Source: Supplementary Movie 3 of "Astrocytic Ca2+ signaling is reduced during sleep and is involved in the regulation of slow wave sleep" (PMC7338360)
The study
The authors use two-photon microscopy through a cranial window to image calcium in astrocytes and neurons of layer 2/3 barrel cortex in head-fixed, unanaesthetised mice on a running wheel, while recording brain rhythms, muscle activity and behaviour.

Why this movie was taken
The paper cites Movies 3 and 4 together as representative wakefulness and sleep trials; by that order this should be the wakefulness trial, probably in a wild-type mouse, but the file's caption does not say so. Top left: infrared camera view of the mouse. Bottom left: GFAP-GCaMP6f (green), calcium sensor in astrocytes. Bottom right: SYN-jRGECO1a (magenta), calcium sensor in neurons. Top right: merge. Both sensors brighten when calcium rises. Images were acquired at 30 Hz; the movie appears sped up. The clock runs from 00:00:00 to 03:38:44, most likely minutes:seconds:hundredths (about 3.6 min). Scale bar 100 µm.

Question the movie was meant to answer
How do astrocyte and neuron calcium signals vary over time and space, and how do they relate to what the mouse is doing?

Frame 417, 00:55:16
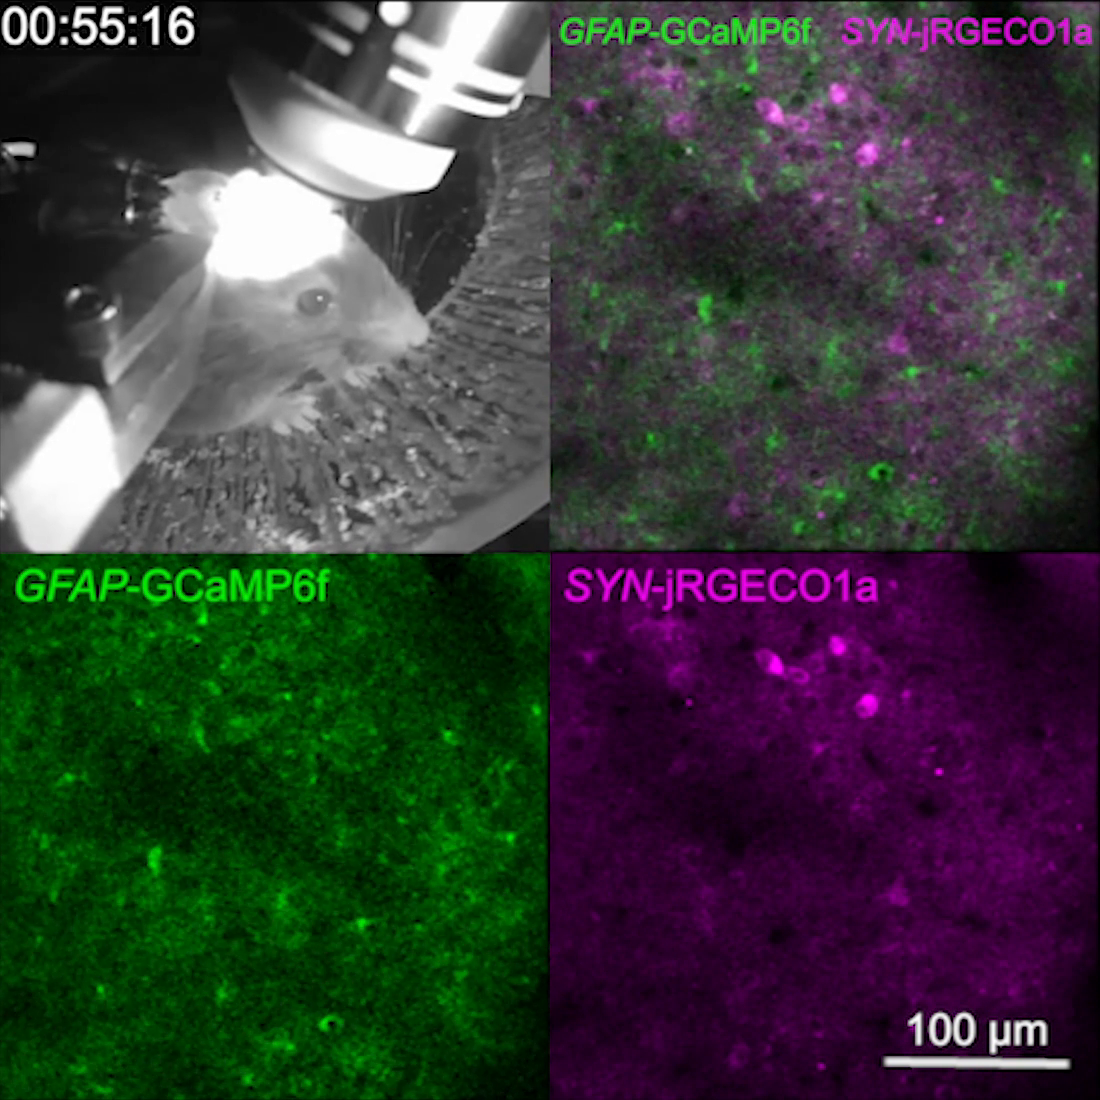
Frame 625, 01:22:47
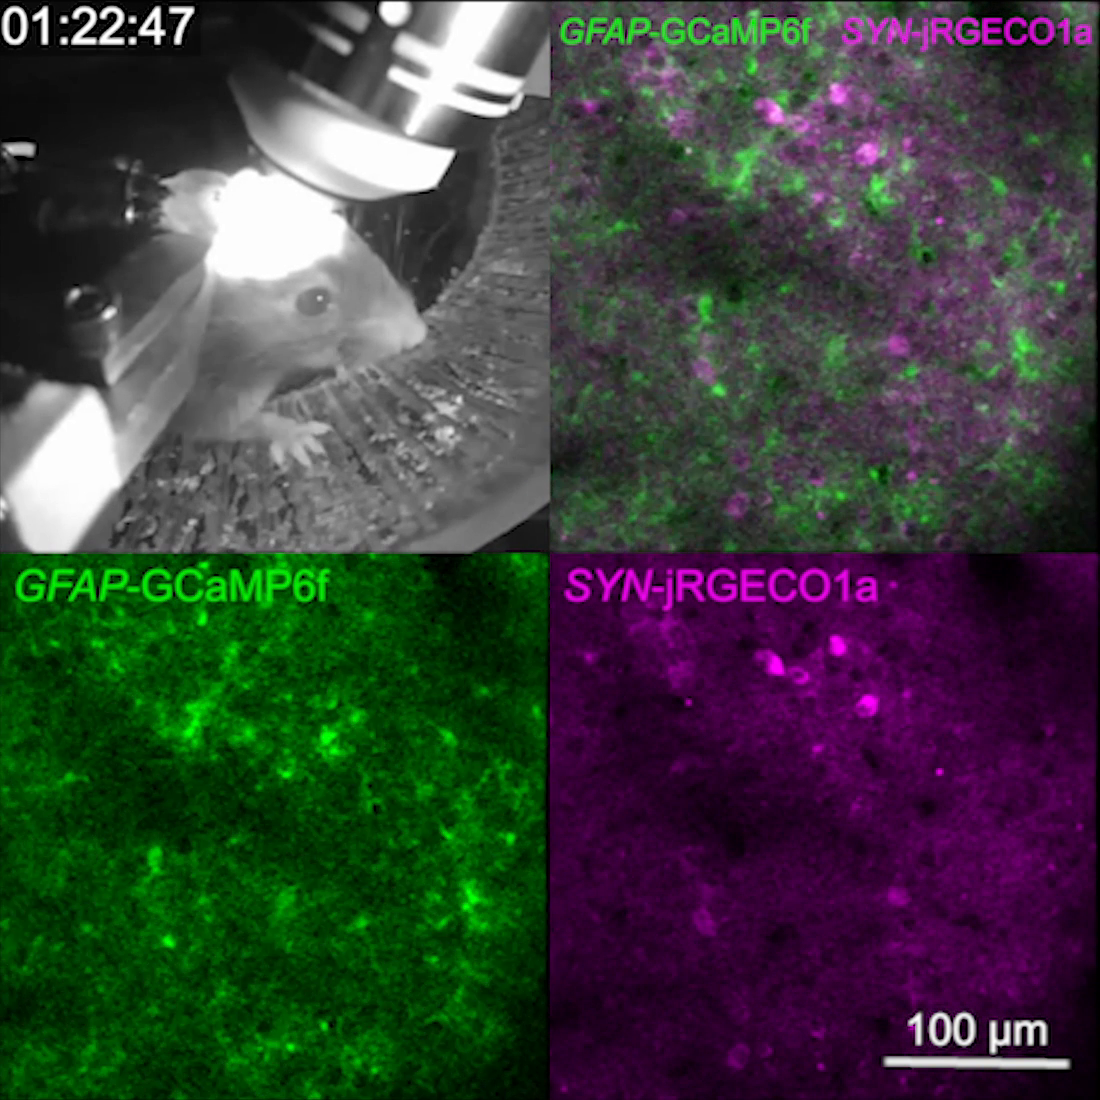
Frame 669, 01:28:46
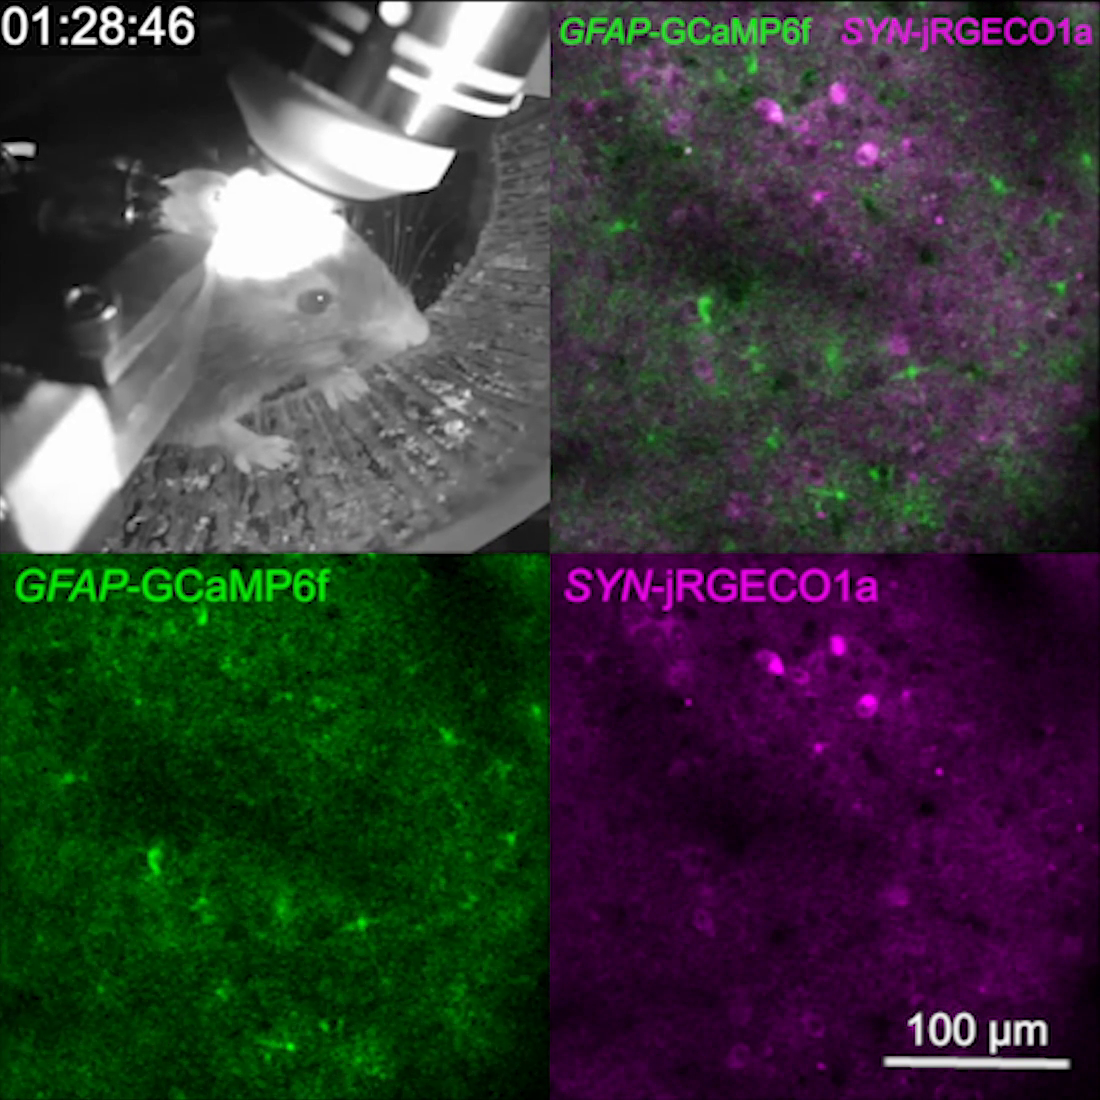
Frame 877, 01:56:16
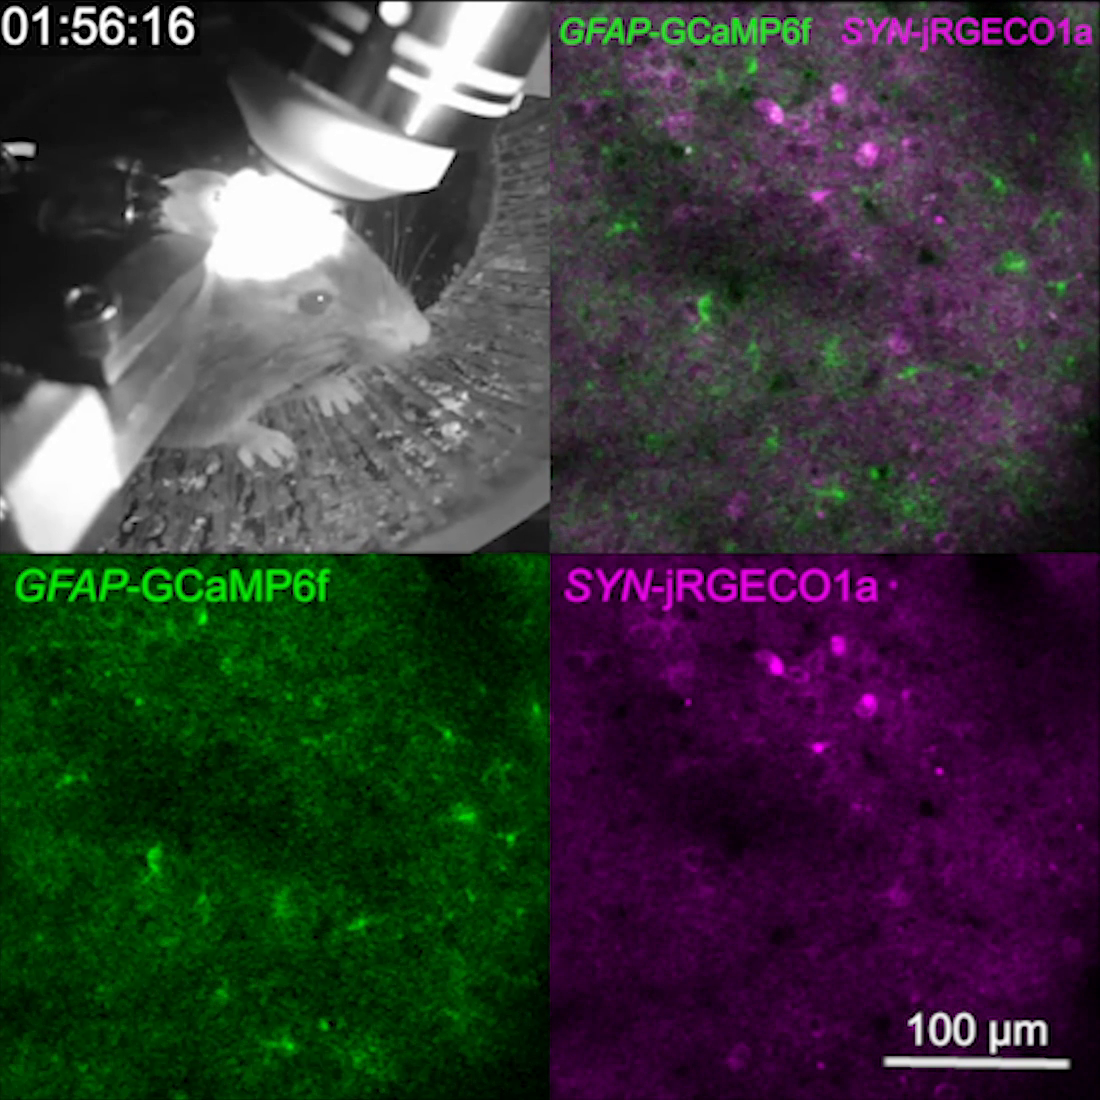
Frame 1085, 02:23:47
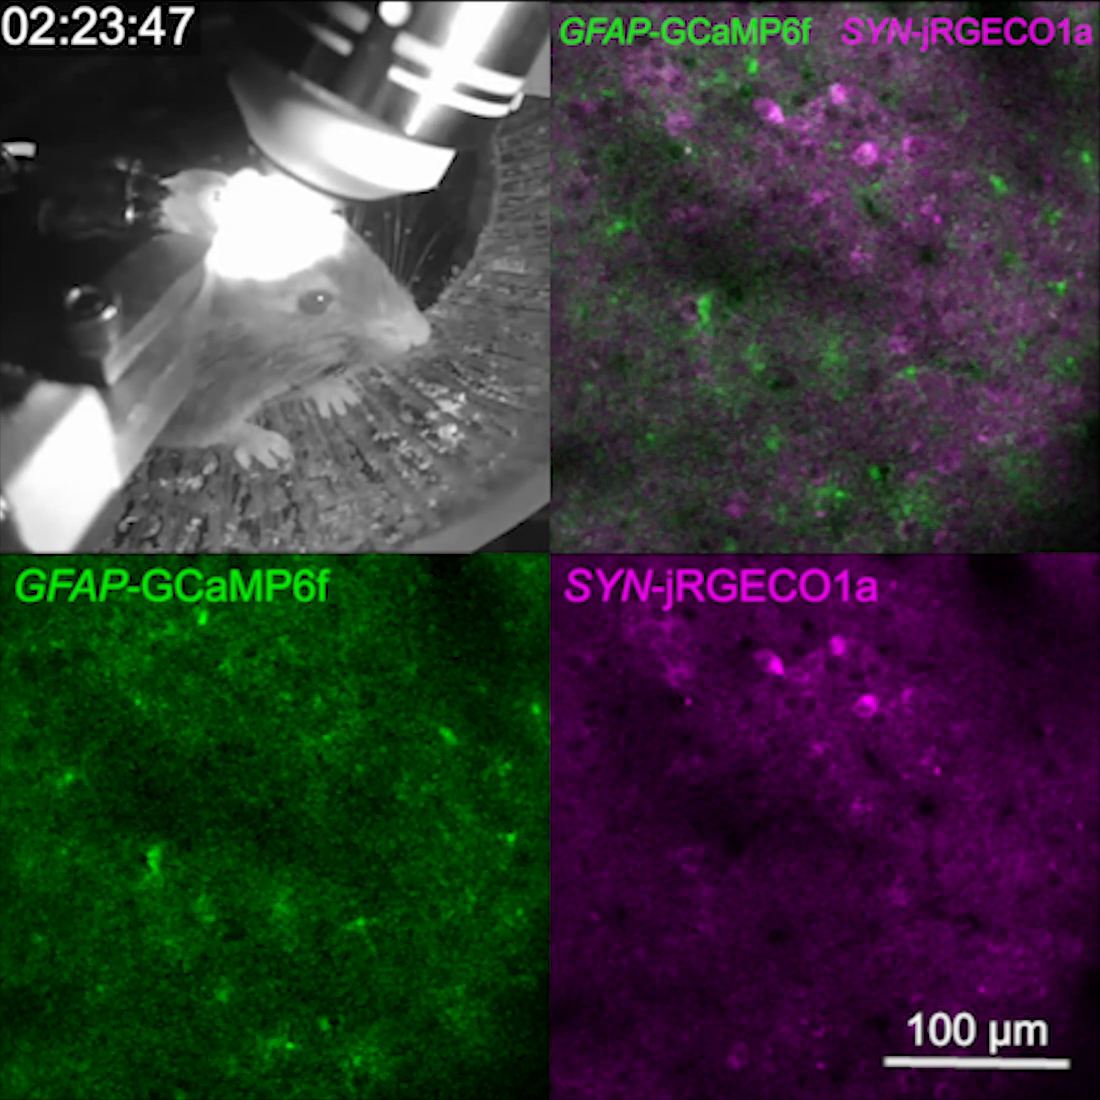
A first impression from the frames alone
Astrocyte groups are recruited in the same order in a partial and a full response. Seen: in the 78-83 s response, the edge territory is already near its brightest at frame 613, while patches under the neuronal cluster peak later (frame 625) and the edge is slightly weaker. Astrocytes beyond the dim zone add only small spots. In the large event the edge territory again leads (frames 1157-1169), the cluster-side astrocytes follow (1169-1177), and the group beyond the dim zone fills last (1205) and clears last (1229-1241). The smaller event looks like the same sequence cut short. Inference: astrocytes may have ranked thresholds or delays to a shared arousal signal, so a stronger or longer drive moves further down a fixed list. The notes describe staggering within the large event but not its repetition across events.

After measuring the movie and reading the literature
Strong responders in a small event start earlier later
In one awake mouse, astrocyte patches that brightened most in a partial response to running tended to start earlier in one field-wide response 75 seconds later, but the starting order within the two responses did not match.

The first reader proposed that astrocytes are recruited in the same order in a partial and in a full response to running. That needs matching onset ranks across events. The ranks do not match: over 167 responding tiles, half-peak onset in the small event does not predict that in the large one (rho 0.10, p 0.30), and a weak relation at 20% of peak vanishes among strong responders.

The visual impression has a real core. The first focus lies at the right edge in 3 of 3 events mapped, though on different pixels. In the large event, astrocytes beyond the dim zone fill and clear last. But averaged over territories, edge and cluster side reach half-peak together (frames 1171-1174), and beyond the dim zone the small-event signal is too weak to call late. Drift is below 0.6 pixel and the neurons keep their shapes.

What carries over is strength. Tiles that brightened most in the small event started earlier in the large one: rho -0.49, and -0.50 after removing position, baseline brightness, neuronal rise and large-event peak. Under the same covariates 49 overlapping quiet windows range from -0.31 to +0.20. Of the 36 strongest tiles, 28 started before the median, about 0.8 s ahead. Leaving out both hot patches still gives -0.46.

The limits are serious. This is one pair of events in one field. Of three partial events only one exceeds quiet windows; the other two give -0.29 and -0.15. Of 16 cell-scale blocks, 3 of the top 4 but only 5 of the top 8 start early. The sleep movie does not replicate it: its raw relation (-0.46) mostly follows baseline brightness (-0.23 corrected).

My reading is graded local responsiveness to a shared drive rather than a fixed list. Cause is untested. Cell sensitivity, local noradrenaline, neuronal input (early tiles had a larger neuronal rise, -0.52) and priming by the first event all remain open.

The paper reports about 25% overlap of active areas between locomotion episodes, small events merging into larger ones, and traces of large and small responses, but I found no test of order or of amplitude against onset. The nearest published result is in hippocampus, where each astrocyte region has its own consistent delay in global events (PMC11089000); consistent single-astrocyte timing is also known in visual cortex (PMC11002016). Stable site-specific timing is therefore known. The possible addition is that small-event size forecasts large-event timing, which needs many events per field.

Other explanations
1. Local neuronal or neuropil input sets the map. For: red rise correlates with early C onset (-0.52) and with B peak (0.39). Against: the link remains after red baseline and rise are regressed out (-0.50). Population red is a coarse control. About 20%.
2. Recent history: B primed the same places for C 75 s later. Cannot be excluded with one pair; the weaker result for A1 and A2 would fit it. About 12%.
3. Sensor level, illumination or clipping. For: baseline predicts peak size in C (0.64), and it is a real confound in Movie 4. Against, here: baseline does not predict C onset (-0.07), nor does C peak (0.02), and a low absolute threshold also gives -0.34. About 8%.
4. Process-to-soma spread, as in hippocampus, with process-rich places early. For: bright somata beyond the dim zone fill late. Not segmented here. About 8%.
5. Focal shift or motion: drift under 0.6 px, neurons unchanged in shape. About 2%.

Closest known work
Nearest: PMC11089000 (opened by keyword), hippocampal astrocytes in behaving mice: delay to the global signal varies across regions, is consistent for a given region, can last seconds and forms an apparent sequence, processes early and somata late. Same: stable site-specific timing in arousal-linked events. Left as new: in cortex, size in a partial event forecasting onset in a full one, from one event pair only.
PMC11002016 (opened by keyword), visual cortex: timing within individual astrocytes is remarkably consistent across novel-object encounters. Different task; no partial-versus-full comparison.
PMC11649242 (opened by keyword): local responses become a whole-cell surge above 23% of the arborization. Within a cell, sensory-evoked.
PMC10278990 (opened by keyword): locomotion response delayed by seconds; processes before somata (abstract).
PMC387267 (opened by keyword): coordination of neighbouring astrocytes in anaesthetised rats.
PMC8215280 (opened by keyword): review of quasi-synchronous noradrenergic rises.
PMC7710743, PMC6981284: search results only.

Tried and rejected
Fixed onset order: not repeated among strong responders. Peak-time order: -0.05. Edge-before-cluster order in C by territory: not found at 50%. A1 and A2 as extra support: inside the quiet-window range once the same covariates are used. Two hot patches carrying the link: no, partial -0.46 without them. Sensor level or spatial gradient: do not explain it here. Motion: not supported. Movie 4 as replication: mostly baseline brightness. Movies 1 and 2: not testable. Not run because the data are missing: noradrenaline recording, calcium-insensitive green control, segmented cells over many events.

